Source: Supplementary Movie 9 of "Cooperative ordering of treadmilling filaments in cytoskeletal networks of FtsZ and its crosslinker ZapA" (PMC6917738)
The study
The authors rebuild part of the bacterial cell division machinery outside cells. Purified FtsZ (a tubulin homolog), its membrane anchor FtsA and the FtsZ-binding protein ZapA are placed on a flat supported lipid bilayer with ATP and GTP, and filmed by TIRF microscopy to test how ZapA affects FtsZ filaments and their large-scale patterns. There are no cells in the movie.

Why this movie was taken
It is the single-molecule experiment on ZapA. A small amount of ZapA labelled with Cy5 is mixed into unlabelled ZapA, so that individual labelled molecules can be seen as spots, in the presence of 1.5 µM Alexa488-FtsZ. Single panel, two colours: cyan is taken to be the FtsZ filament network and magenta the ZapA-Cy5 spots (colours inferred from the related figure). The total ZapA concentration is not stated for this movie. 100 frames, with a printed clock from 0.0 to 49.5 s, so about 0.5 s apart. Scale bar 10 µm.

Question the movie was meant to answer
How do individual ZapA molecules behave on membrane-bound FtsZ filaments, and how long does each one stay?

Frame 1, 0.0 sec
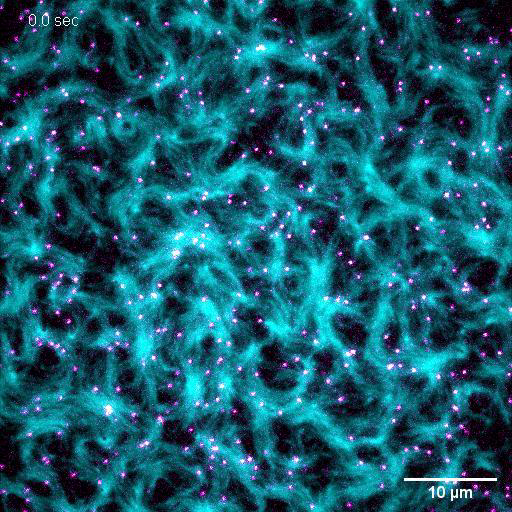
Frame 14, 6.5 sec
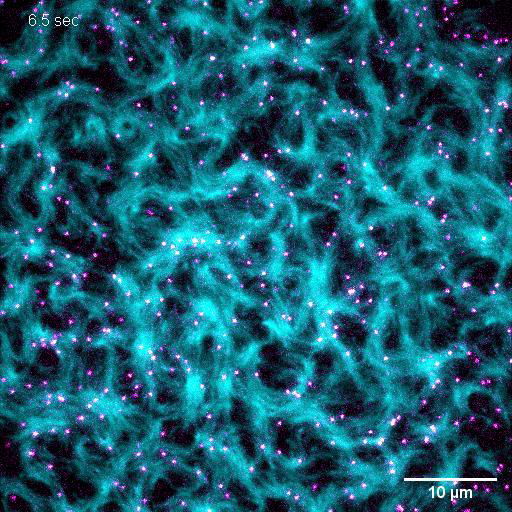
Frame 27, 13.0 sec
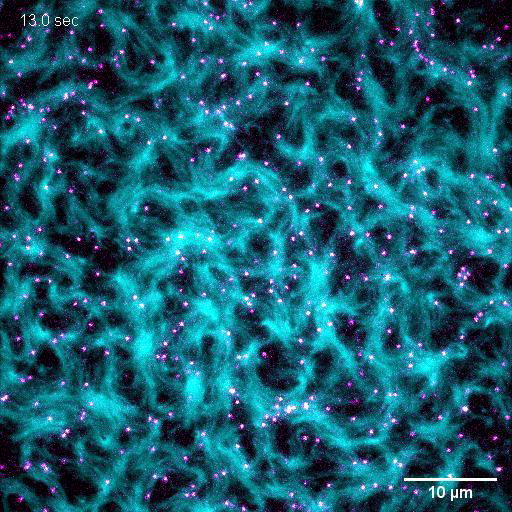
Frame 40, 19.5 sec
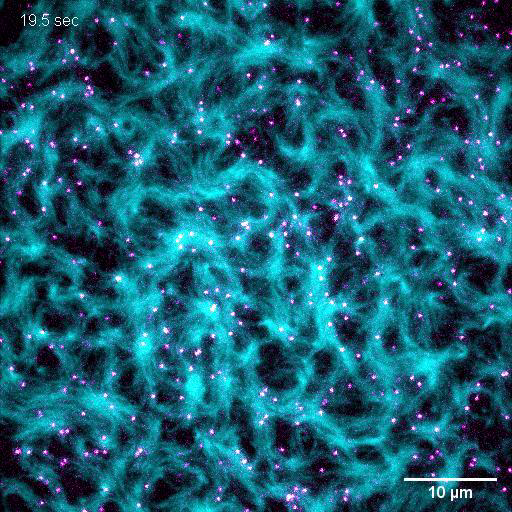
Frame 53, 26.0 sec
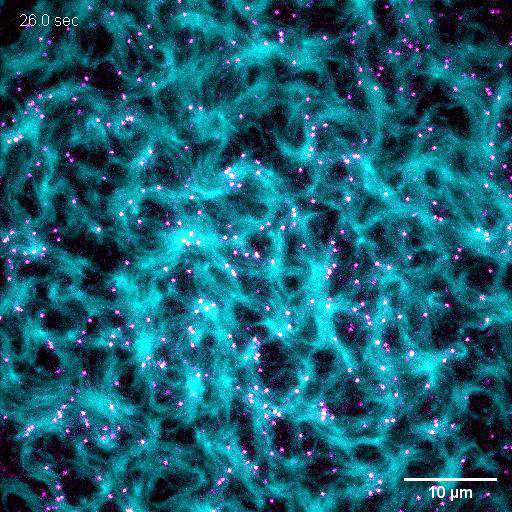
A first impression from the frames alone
ZapA stays do not follow one off-rate: loss is steep in the first 0.5 s, then slower. The survival measured in the notes (chance-corrected: 35% at 0.5 s, 21% at 1 s, 12% at 2 s) is far from a single exponential. If 35% survive each step, about 12% should remain at 1 s and 1.5% at 2 s. From 0.5 to 2 s the decline corresponds to a half-life near 1 s, close to the 1.2 s half-recovery of the companion ZapA bleaching movie. ZapA may therefore make many very brief contacts (surface, single filaments, one-sided grip) and a smaller set of stays of a second or more (two-filament or neighbour-assisted grip). The summary's single phrase 'below a second' may hide this. The few stuck spots, rebinding or missed detections could produce part of the curve.

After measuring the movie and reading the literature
Most ZapA spots vanish within half a second
In one movie, single labelled ZapA molecules on an FtsZ filament network do not all leave at one rate: 76% of 22,000 tracks are seen in a single frame, most others fade over about a second and a few sites keep signal for many seconds, but the movie does not show whether the brief ones are on filaments at all.

What cannot be settled comes first: no FtsZ-free, binding-dead or dimer-only single-ZapA movie is supplied, and the one available mechanistic test, kinetics against local FtsZ, was nearly flat. So the cause of the brief spots is open.

What is seen is firm for this one movie. Chance-corrected survival of ZapA spots is 36% at 0.5 s, 22% at 1 s and 13% at 2 s, the reader's numbers. Of 22,000 gap-tolerant tracks, 16,738 (76%) last one frame, and two components beat one by thousands of BIC units. After removing recurrent sites, one exponential of 0.5-0.7 s fits everything from 0.5 s onward, so the slower tail is largely the stuck class; but that exponential starts at only 0.56-0.65. The low start recurs in 4 of 4 time quarters and 4 of 4 quadrants.

Could it be missed detections? In simulation, 35% misses would imitate it. Counting on-off-on patterns gives 2.2% misses per frame, 9.9% at most. Cy5-FtsZ at the same interval starts at 0.98 and 1.01. Permanent darkening of a dye subset is less well excluded, since laser powers may differ; and 41% and 13.5% of Cy5-FtsZ tracks are one frame too, so some one-frame tracks are generic.

Are the brief spots on filaments? They lean to FtsZ moderately (32% in the brightest quarter of the area, 18% in the dimmest), but many are in FtsZ-poor places, and one-frame share barely changes, 80% to 74-75%. Movie 8 recovers about 30% by 0.55 s without a resolved fast phase, whereas 64% of spots have gone by 0.5 s. Either many brief spots are not filament-bound, or depletion and rebinding slow recovery. I hold the two readings about equal.

The paper reports one lifetime, 0.94 s, and its Methods keep only particles seen in at least two frames and fit one exponential. Approximating that rule drops 64% of tracks here and gives 1.02 s by least squares, 1.25 s by likelihood. The figure is thus compatible with this movie but does not describe most appearances.

The biological idea is already published: high-speed AFM found ZapA residence of 0.34 s on single filaments, 0.66 s on double and 3.8 s beside another ZapA. The times fitted here resemble those but shift with the site filter and include an extrapolated fast value, so this is no test. What remains is modest: a new setting for a probable known behaviour, and a caution about the single published lifetime.

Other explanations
1. Many brief spots are contacts with membrane or glass, or passages from solution (about 40%, as likely as the filament reading). For: many lie in FtsZ-poor areas (18% against 25% if uniform), kinetics nearly equal across FtsZ levels; dim spots survive worst (0.14 at 0.5 s); movie 8 recovers about 30% by 0.55 s while 64% of spots are gone by 0.5 s, half-time 1.05-1.11 s, second component not clearly supported (dBIC 0.3, 2.4). Against: enrichment on FtsZ; bright spots alone start at 0.54. Depletion and rebinding also slow FRAP.
2. Random misses or reversible blinking (about 3%): would mimic the curve at 35% per frame but measured 2.2%, at most 9.9%.
3. Noise or crowding (about 3%): controls start at 0.93-1.01.
4. A dye subset bleaching or going dark for good within one frame (about 10%): absent in the snapshot survival of Cy5-FtsZ, but laser power in the two movies may differ.
5. Stuck spots alone: explain most of the slow-down between 1 and 10 s, not the first-step loss.
6. Movement out of the radius: 3 px adds only 0.02-0.04 at 0.5 s, mostly chance.
7. Hopping or multi-dye particles: one-frame spots are no more clustered than persistent ones (1.02-1.13 against 0.95-1.07 at 6-14 px).

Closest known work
PMC12216130 (opened): high-speed AFM of K. pneumoniae ZapA on FtsZ with GMPPNP; residence 0.34, 0.66 and 3.8 s (n=100 each) for single filament, isolated on double filament, beside another ZapA. Same: several ZapA dwell classes set by pairing and neighbours, the reader's proposal. Differs: species, method, no FtsA-membrane treadmilling network. Left as new: a non-single-exponential survival for ZapA in that network, and that the published lifetime excludes one-frame appearances. PMC6917738 (source, opened): one mono-exponential lifetime. PMC12754632 (opened): two-pronged ZapA binding; the passages read give no dwell measurement. PMC7246612 (I83E): seen in search only.

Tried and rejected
- First survival-by-FtsZ split showed a strong gradient (S(0.5 s) 0.19 to 0.34); discarded because spots leak into green (1.44 in the same frame, 1.08 three frames before). With temporal medians or a ring it nearly disappears.
- FtsZ enrichment of stuck sites has the same leak and is not used.
- Visible strings of spots suspected as hopping particles: no excess clustering.
- "Low start means a fast class" was not safe alone, since 35% random misses imitate it; the on-off-on count was then run and excludes that.
- A check returned nothing, rerun as a check. First FRAP fit used a wrong centre, redone.
- Display clipping at 255 prevents a stoichiometry or step-bleaching test.

